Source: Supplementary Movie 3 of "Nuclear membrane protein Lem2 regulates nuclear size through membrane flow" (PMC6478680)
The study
The authors ask what sets the size of the nucleus relative to the cell in Schizosaccharomyces pombe. They delete or add copies of genes for nuclear membrane and ER proteins, alter membrane synthesis or nucleocytoplasmic transport, and measure nuclear and cell volume.

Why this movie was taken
It shows lem2∆ cells, which lack the inner nuclear membrane protein Lem2, treated with 10 µg/ml cerulenin, an inhibitor of fatty acid synthetase that reduces membrane availability. Companion movies show treated wild type and untreated cells. Cells are in a microfluidic chamber at 32 °C. Single panel: brightfield in magenta shows the cells; Cut11-GFP in green marks the nuclear envelope (maximum intensity projection). Frames are 5 min apart, from 0 to 300 min; cerulenin was added at -1 min. No clock is printed. Scale bar 10 µm.

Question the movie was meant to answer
In cells without Lem2, does limiting fatty acid synthesis affect the nucleus and its envelope, and if so how, when, and at which stages of the cell cycle?

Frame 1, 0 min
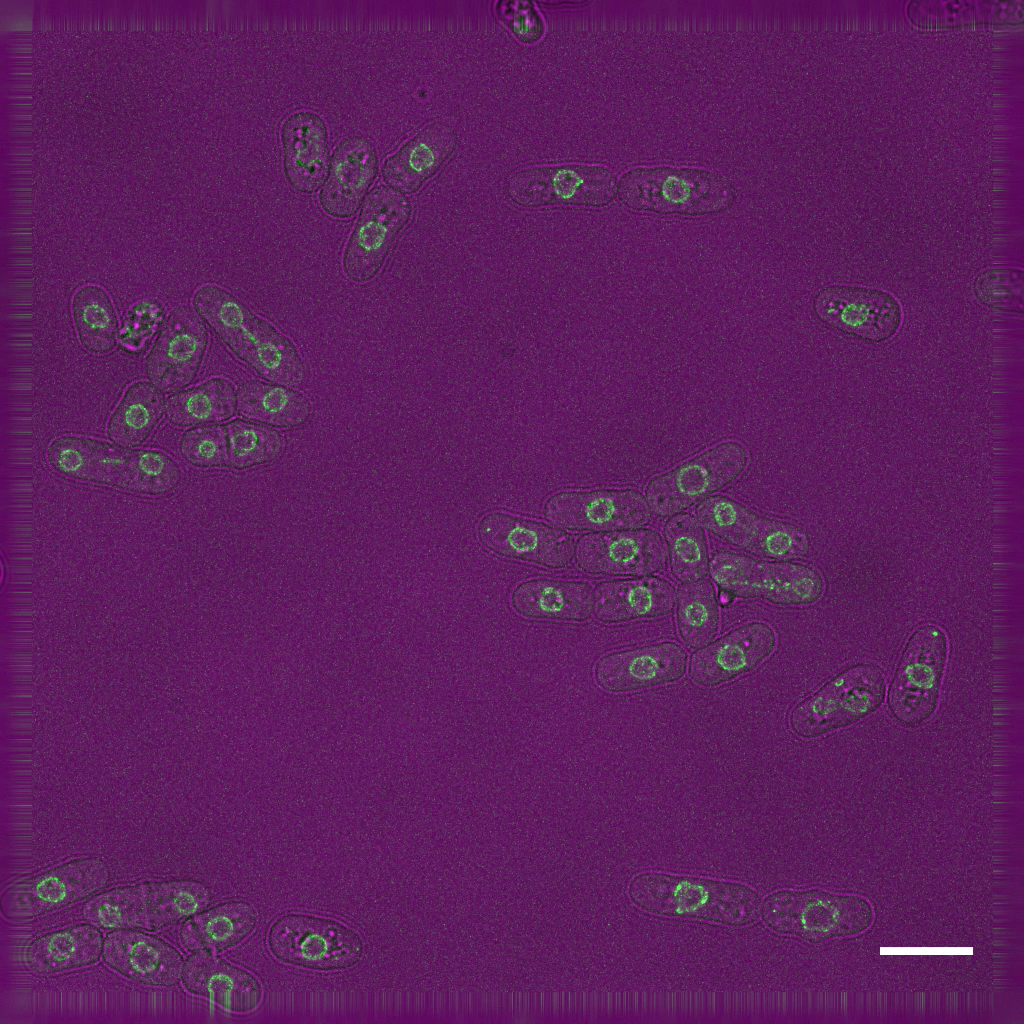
Fission yeast keeps its nuclear envelope through mitosis. The spindle lengthens inside the intact nucleus and draws it into a dumbbell, so turning one sphere into two with little change in total volume needs roughly a quarter more envelope surface. That membrane comes from the ER, which is continuous with the outer nuclear membrane and ultimately depends on fatty acid synthesis. Cut11, a transmembrane nucleoporin that also anchors spindle pole bodies in mitosis, outlines the envelope. Lem2 normally tethers chromatin to the inner membrane, and other work gives it a part in keeping the boundary between nuclear envelope and ER (PMC7264229). Cerulenin, added a minute ago, tests whether an envelope without Lem2 can cope when new lipid is short.

The population is asynchronous and can be read as a baseline. Most cells are in interphase, with one roughly round nucleus, about 3 µm across, outlined by punctate Cut11. Two cells in the left-hand cluster are in late anaphase, their daughter nuclei still joined by, or flanking, a thin Cut11-positive bridge. A cell in the central cluster also has its envelope drawn out along the cell, with a ring at one end and an irregular lobe at the other, probably anaphase as well, and the granular cell to its right has a two-lobed nucleus. One septated pair has clearly unequal nuclei, and a few cells are granular or carry Cut11 foci away from the nucleus. These defects probably predate the drug and reflect lem2∆ itself or poor cell health.

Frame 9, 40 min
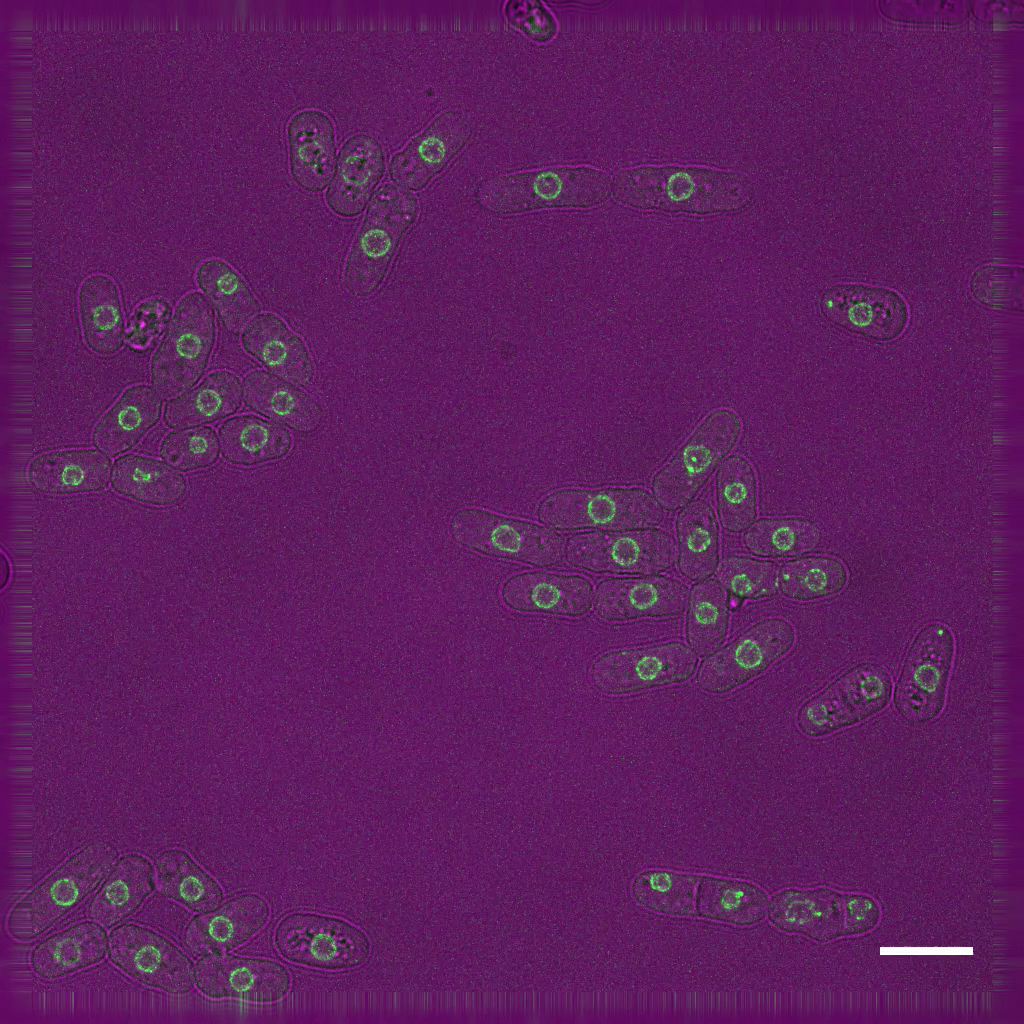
Early trouble is concentrated in the cells going through mitosis, while interphase nuclei stay round with continuous Cut11 outlines, about 3 µm across, even as their cells lengthen. In the lower-right pair, one nucleus elongates by 5 min and splits by 15 min. Its neighbour follows more slowly, its envelope turning patchy; it stretches until 15 min and splits by 20 min. By 40 min a septum separates its large, ragged nucleus, with a bright Cut11 clump left from the bridge, from a small one. In the left-hand cluster, one daughter of a late-anaphase cell is still a round ring at 5 min, then shrinks within five minutes to a compact body with a Cut11 tail and later crumples. It fails after the two nuclei have parted, so the weak moment may be the re-forming of a closed daughter rather than the stretch itself. A lipid-starved envelope fits, although lem2∆ alone could contribute.

Not every division fails: the other left-hand anaphase cell makes two round nuclei. The drawn-out central nucleus resolves into two, leaving Cut11 foci near the septum. The granular cell at right divides too.

At the top of the central cluster, bright Cut11 foci appear on one nucleus, probably spindle pole bodies at mitotic entry.

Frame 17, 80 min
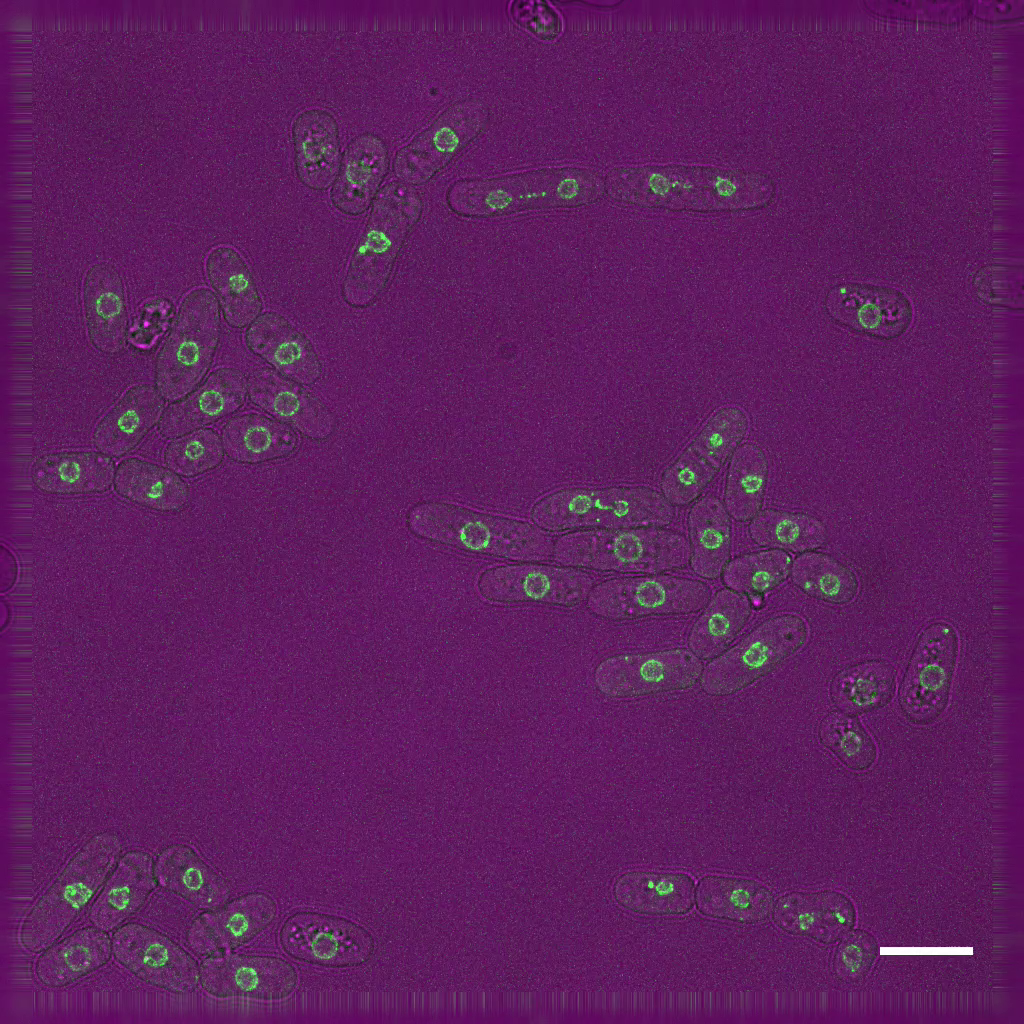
Mitosis is now where most nuclei fail, though outcomes vary. In the central cluster's top cell, the nucleus with bright Cut11 foci stretches by 55 min and splits by 60 min. Its daughters then contract to about 2.1–2.2 µm across, where an even split of the 3.4 µm mother would give about 2.7 µm, so together they keep only about half of her volume. A surface shortage alone should not shrink them this much, so nuclear contents or envelope membrane are probably lost, perhaps through a poorly sealed envelope. A neighbour divides between 75 and 80 min into clearly unequal daughters that are still bridged. At the cluster's lower edge, a nucleus drawn out at 75 min is one crumpled mass by 80 min, as though spindle-driven extension collapsed. In the upper-left group, a round nucleus with bright Cut11 plaques crumples without visible separation, probably at mitotic entry.

The end-to-end long cells do better, forming fairly matched daughters, about 2.5–2.8 µm across, with Cut11 puncta, probably pore remnants, along their bridges. Together their daughters keep about four fifths of the mother's volume.

Some short, apparently interphase cells now have irregular envelopes too, so the defect no longer looks strictly mitotic. Many other interphase nuclei remain round.

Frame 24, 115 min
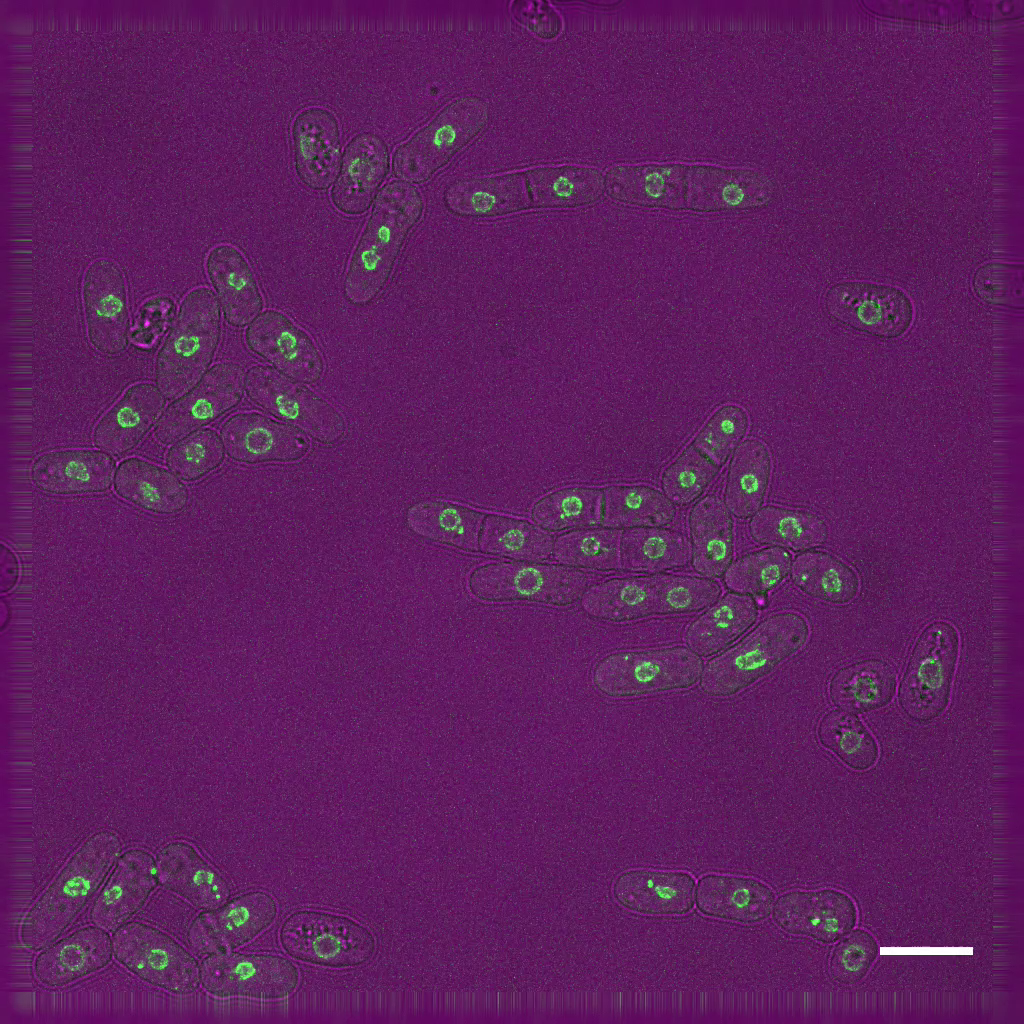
Interphase nuclei now begin to shrink while their envelopes stay closed. In the left-hand cluster, several undivided round nuclei held about 2.9–3.0 µm until 80–90 min and then narrow; one in the middle goes from about 3.0 µm at 90 min to 2.6 µm at 110 min, about a third of its volume, with no stretching or splitting and no visible loss of cell size. Others there become irregular and patchy. Loss of nuclear contents, or of envelope membrane into the ER, would fit; failed mitotic entry remains possible in the irregular ones.

Mitosis itself still works in some cells. Three long cells in the central cluster, whose nuclei were large and round, divide in quick succession. Each nucleus stretches smoothly and parts within about 5–10 minutes into round daughters, fairly matched in the last cell and modestly unequal in the first, whose daughters measure about 2.7 and 2.3 µm. The first two leave Cut11 puncta along the bridge before septating. These envelopes evidently still had enough surface, perhaps from ER reserves.

Nuclei that were already crumpled fare worse. In the upper-left group, one stretches slowly from about 90 min and splits only by 110 min into compact, unequal bodies, while the ruffled nucleus at the central cluster's lower edge lengthens without separating. A short neighbour's nucleus stretches raggedly at 110 min, then is compact again with stray Cut11 foci. The small daughters formed earlier have not regained size.

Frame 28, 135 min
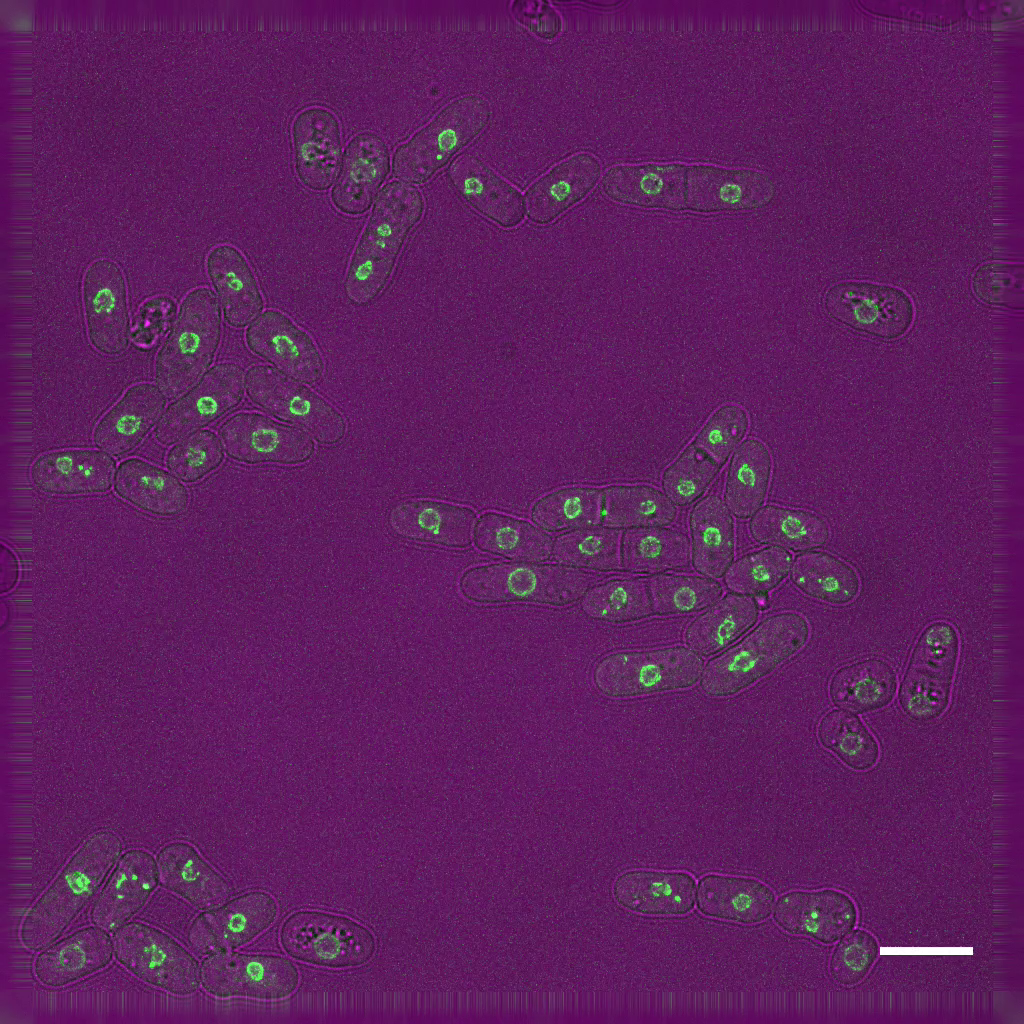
Shrinkage of undivided nuclei continues. In the left-hand cluster, neighbouring rings that measured about 2.7–3.0 µm at 80 min are mostly 2.4–2.8 µm by 130–135 min, and one stays a closed, nearly round ring throughout. Their cells do not visibly shrink, so the nucleus is losing size relative to the cell without dividing.

Division and cytokinesis still go on. The granular cell to the right of the central cluster, its nucleus oval with Cut11 foci at 115 min, is dividing by 120 min and has nuclei near opposite ends by 125 min. In the long cell at the central cluster's lower edge, newly separated nuclei move apart and a septum forms between them. Older septated partners also come apart, so cytokinesis continues despite lipid limitation. One of these lower daughters nevertheless becomes irregular, with a nearby Cut11 focus, while its sister stays round, so clean separation does not guarantee a stable envelope.

In the left-hand groups, one nucleus breaks into scattered Cut11 foci by 125–135 min and another becomes a small ring beside separate foci, suggesting fragmentation or membrane budding. The crumpled central nuclei change shape without dividing, yet a large interphase nucleus nearby remains smooth and about 3.4 µm across.

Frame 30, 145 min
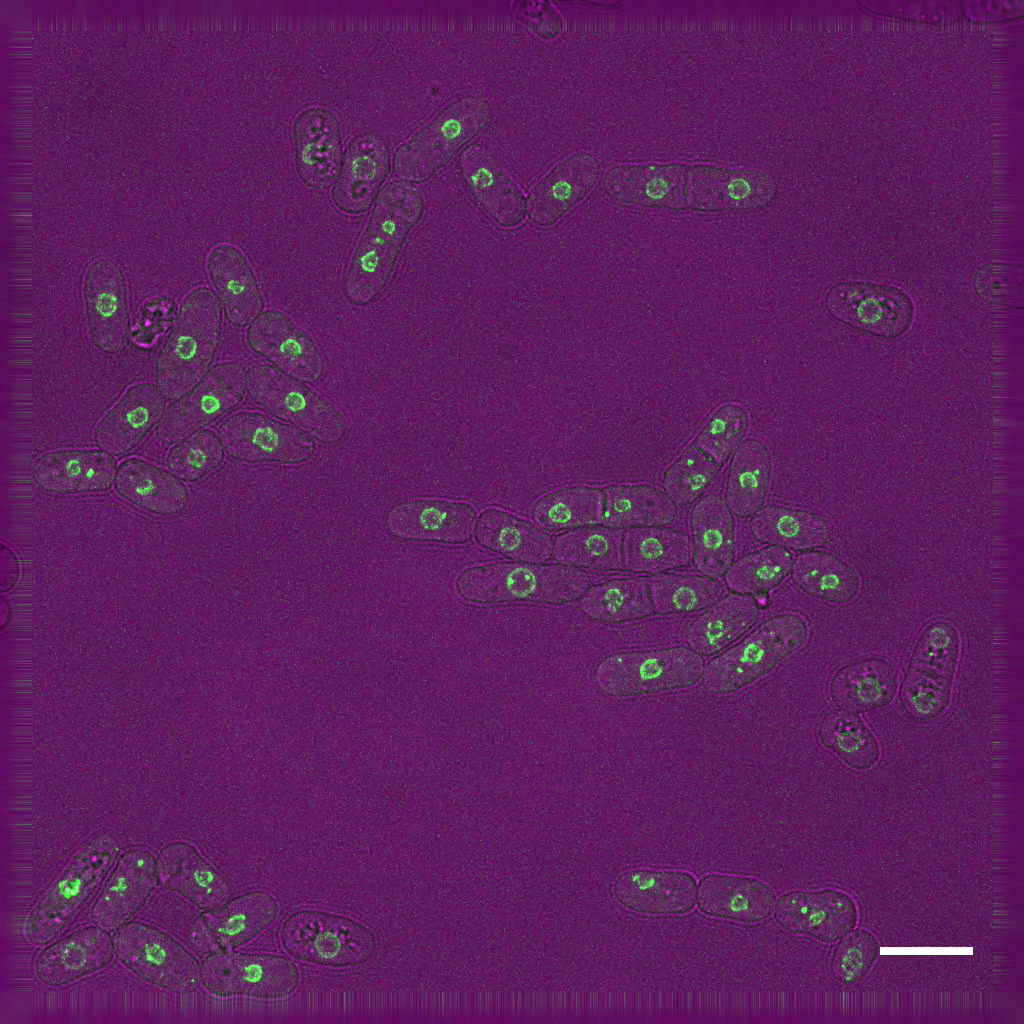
No nucleus completes a clean division in this interval. Instead, strained envelopes stretch, recoil and shed Cut11 material. In the lower-left group, one round nucleus draws out into a narrow bar at 140 min, then is a shorter, irregular oval by 145 min, without separating. The long nucleus at the lower edge of the central cluster likewise contracts into a compact body with stray Cut11 foci. Both fit microtubules pushing against an envelope that cannot extend. The lower-edge nucleus may hold a failing spindle; the lower-left one has no sign of mitotic entry beforehand, so interphase microtubules are as likely. Neither is labelled.

In the left-hand cluster, an open, horseshoe-shaped envelope closes into a small ring by 145 min, so a distorted envelope can partly round up again, perhaps by sealing around reduced contents. Small cells are still being affected: the short cell ending the lower-right chain goes from round to ragged, which looks like interphase damage. A lower-left cell with clumped Cut11 abruptly narrows and turns granular, a sign of severe stress and perhaps of coming death. The large smooth nucleus in the central cluster now carries bright Cut11 foci, possibly spindle poles at mitotic entry.

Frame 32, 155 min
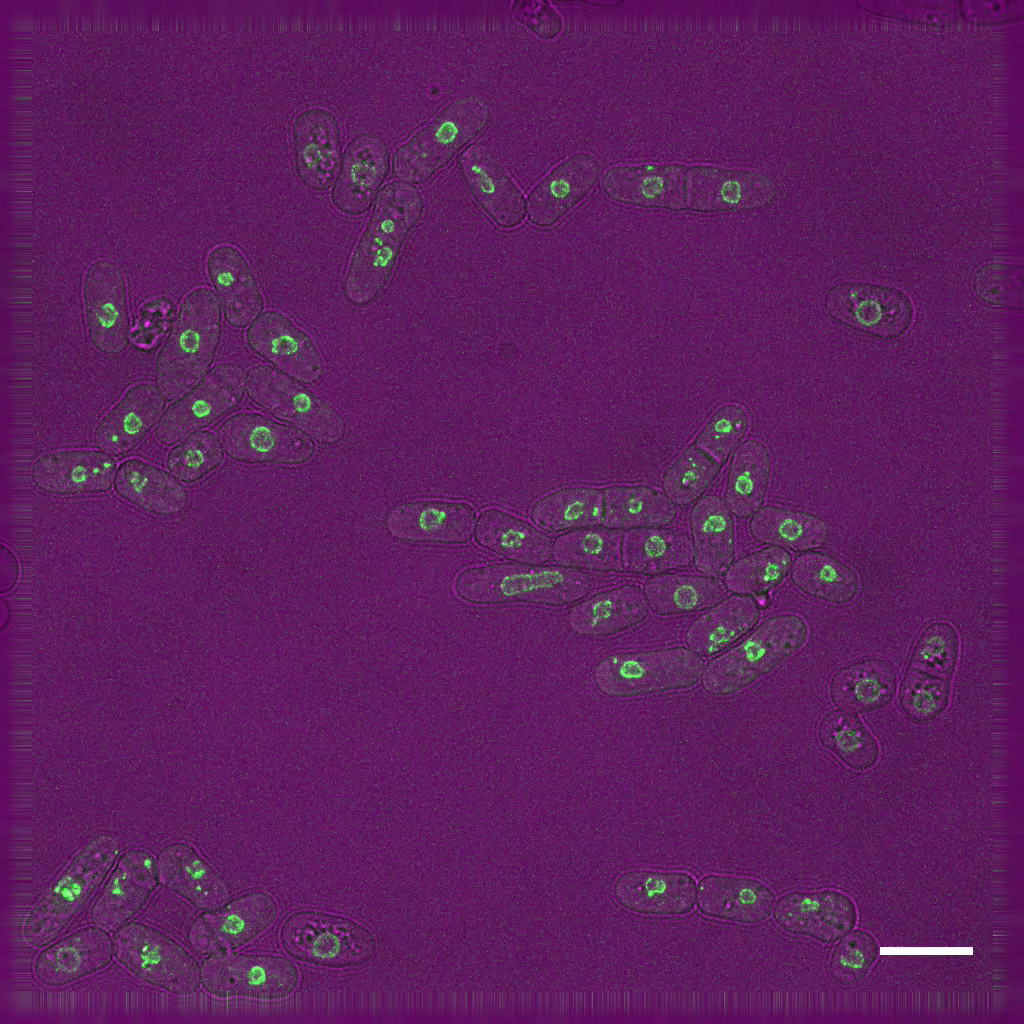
The large nucleus with bright Cut11 foci was indeed entering mitosis: it becomes slightly oval at 150 min and by 155 min is a long, straight-sided tube with a continuous Cut11 outline. The spindle is probably driving anaphase elongation, and the envelope is still supplying surface. It has not yet narrowed in the middle, so whether it can resolve into two is open.

Meanwhile, a short cell next to it goes from a smooth, round nucleus to a small, ragged one within five minutes, without first stretching. So abrupt a loss suggests collapse or leakage in interphase rather than gradual shrinkage. One partner of the septated pair above it crumples similarly.

In the upper group, one nucleus stretches into a narrow bar, while an unseptated cell's larger nucleus breaks up and moves back toward its small partner, suggesting that separation failed. The lower central daughters come apart, one nucleus still round and the other distorted, so cell separation proceeds despite envelope damage. The lower-left cell that narrowed at 145 min fills out again by 150–155 min, its Cut11 still clumped, so that first collapse was reversible.

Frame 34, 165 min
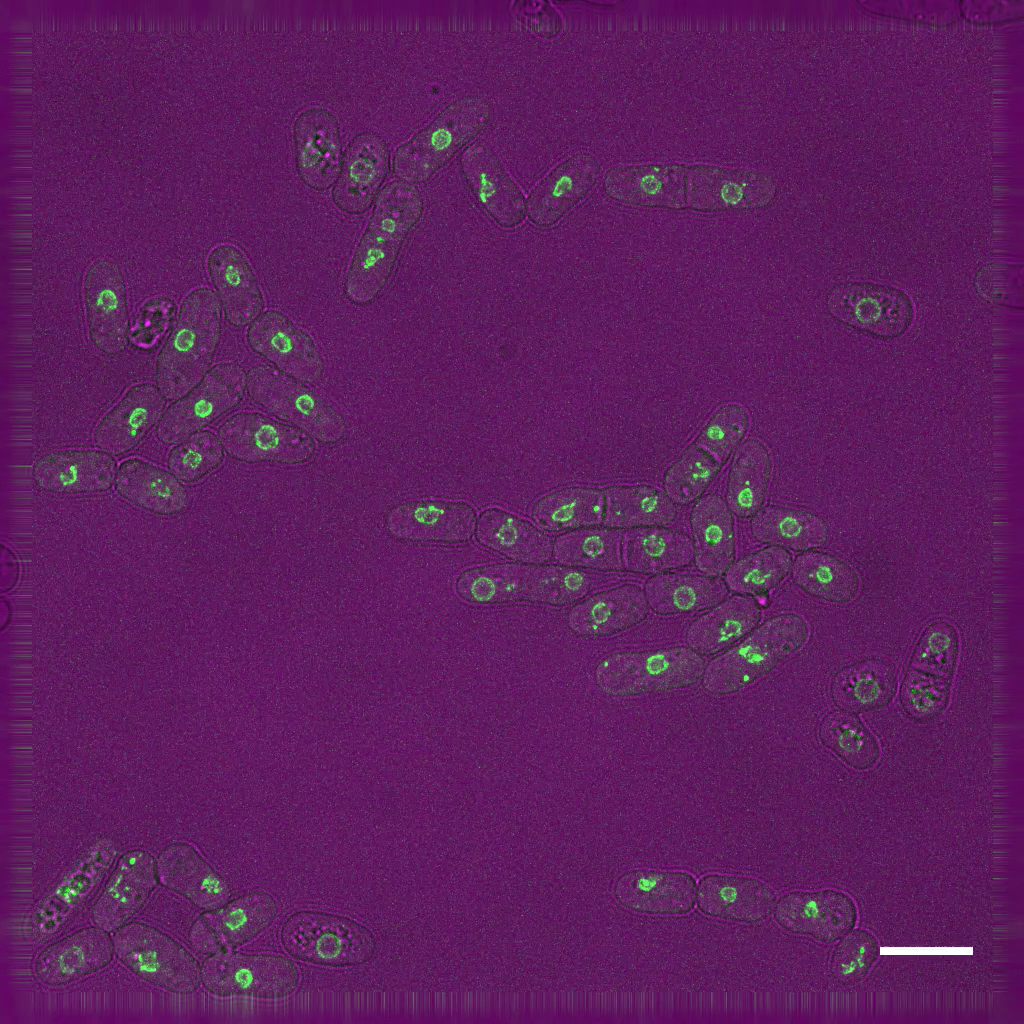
The large nucleus that was a tube at 155 min had enough envelope to finish anaphase: by 160 min it has resolved into two smooth, round nuclei with Cut11 puncta, probably bridge remnants, between them. The daughters are clearly unequal, about 3.0 and 2.1 µm across, almost threefold in volume. Their volumes nevertheless add up to nearly that of the 3.4 µm mother, so little was lost and the nucleus most simply pinched off-centre, rather than one daughter leaking. In other work, blocking fatty acid synthase gave large and small daughters in some fission yeast divisions (PMC4813296), so this fits the lipid shortage itself.

The short cell just above it regains a larger, rounder Cut11 outline within five minutes of its collapse, although a bright focus persists. Its collapse is therefore at least partly reversible, which fits an envelope that ruptures, reseals and refills by import, rather than permanent loss of surface.

Elsewhere damage deepens. The long cell at the cluster's lower edge has a clumped nucleus and now a detached Cut11 focus. In the lower-left group, the cell that had narrowed once and recovered narrows again and turns granular by 165 min, probably dying, while its neighbour's Cut11 scatters into foci. In the small cell ending the lower-right chain, the envelope fragments without a change in cell outline.

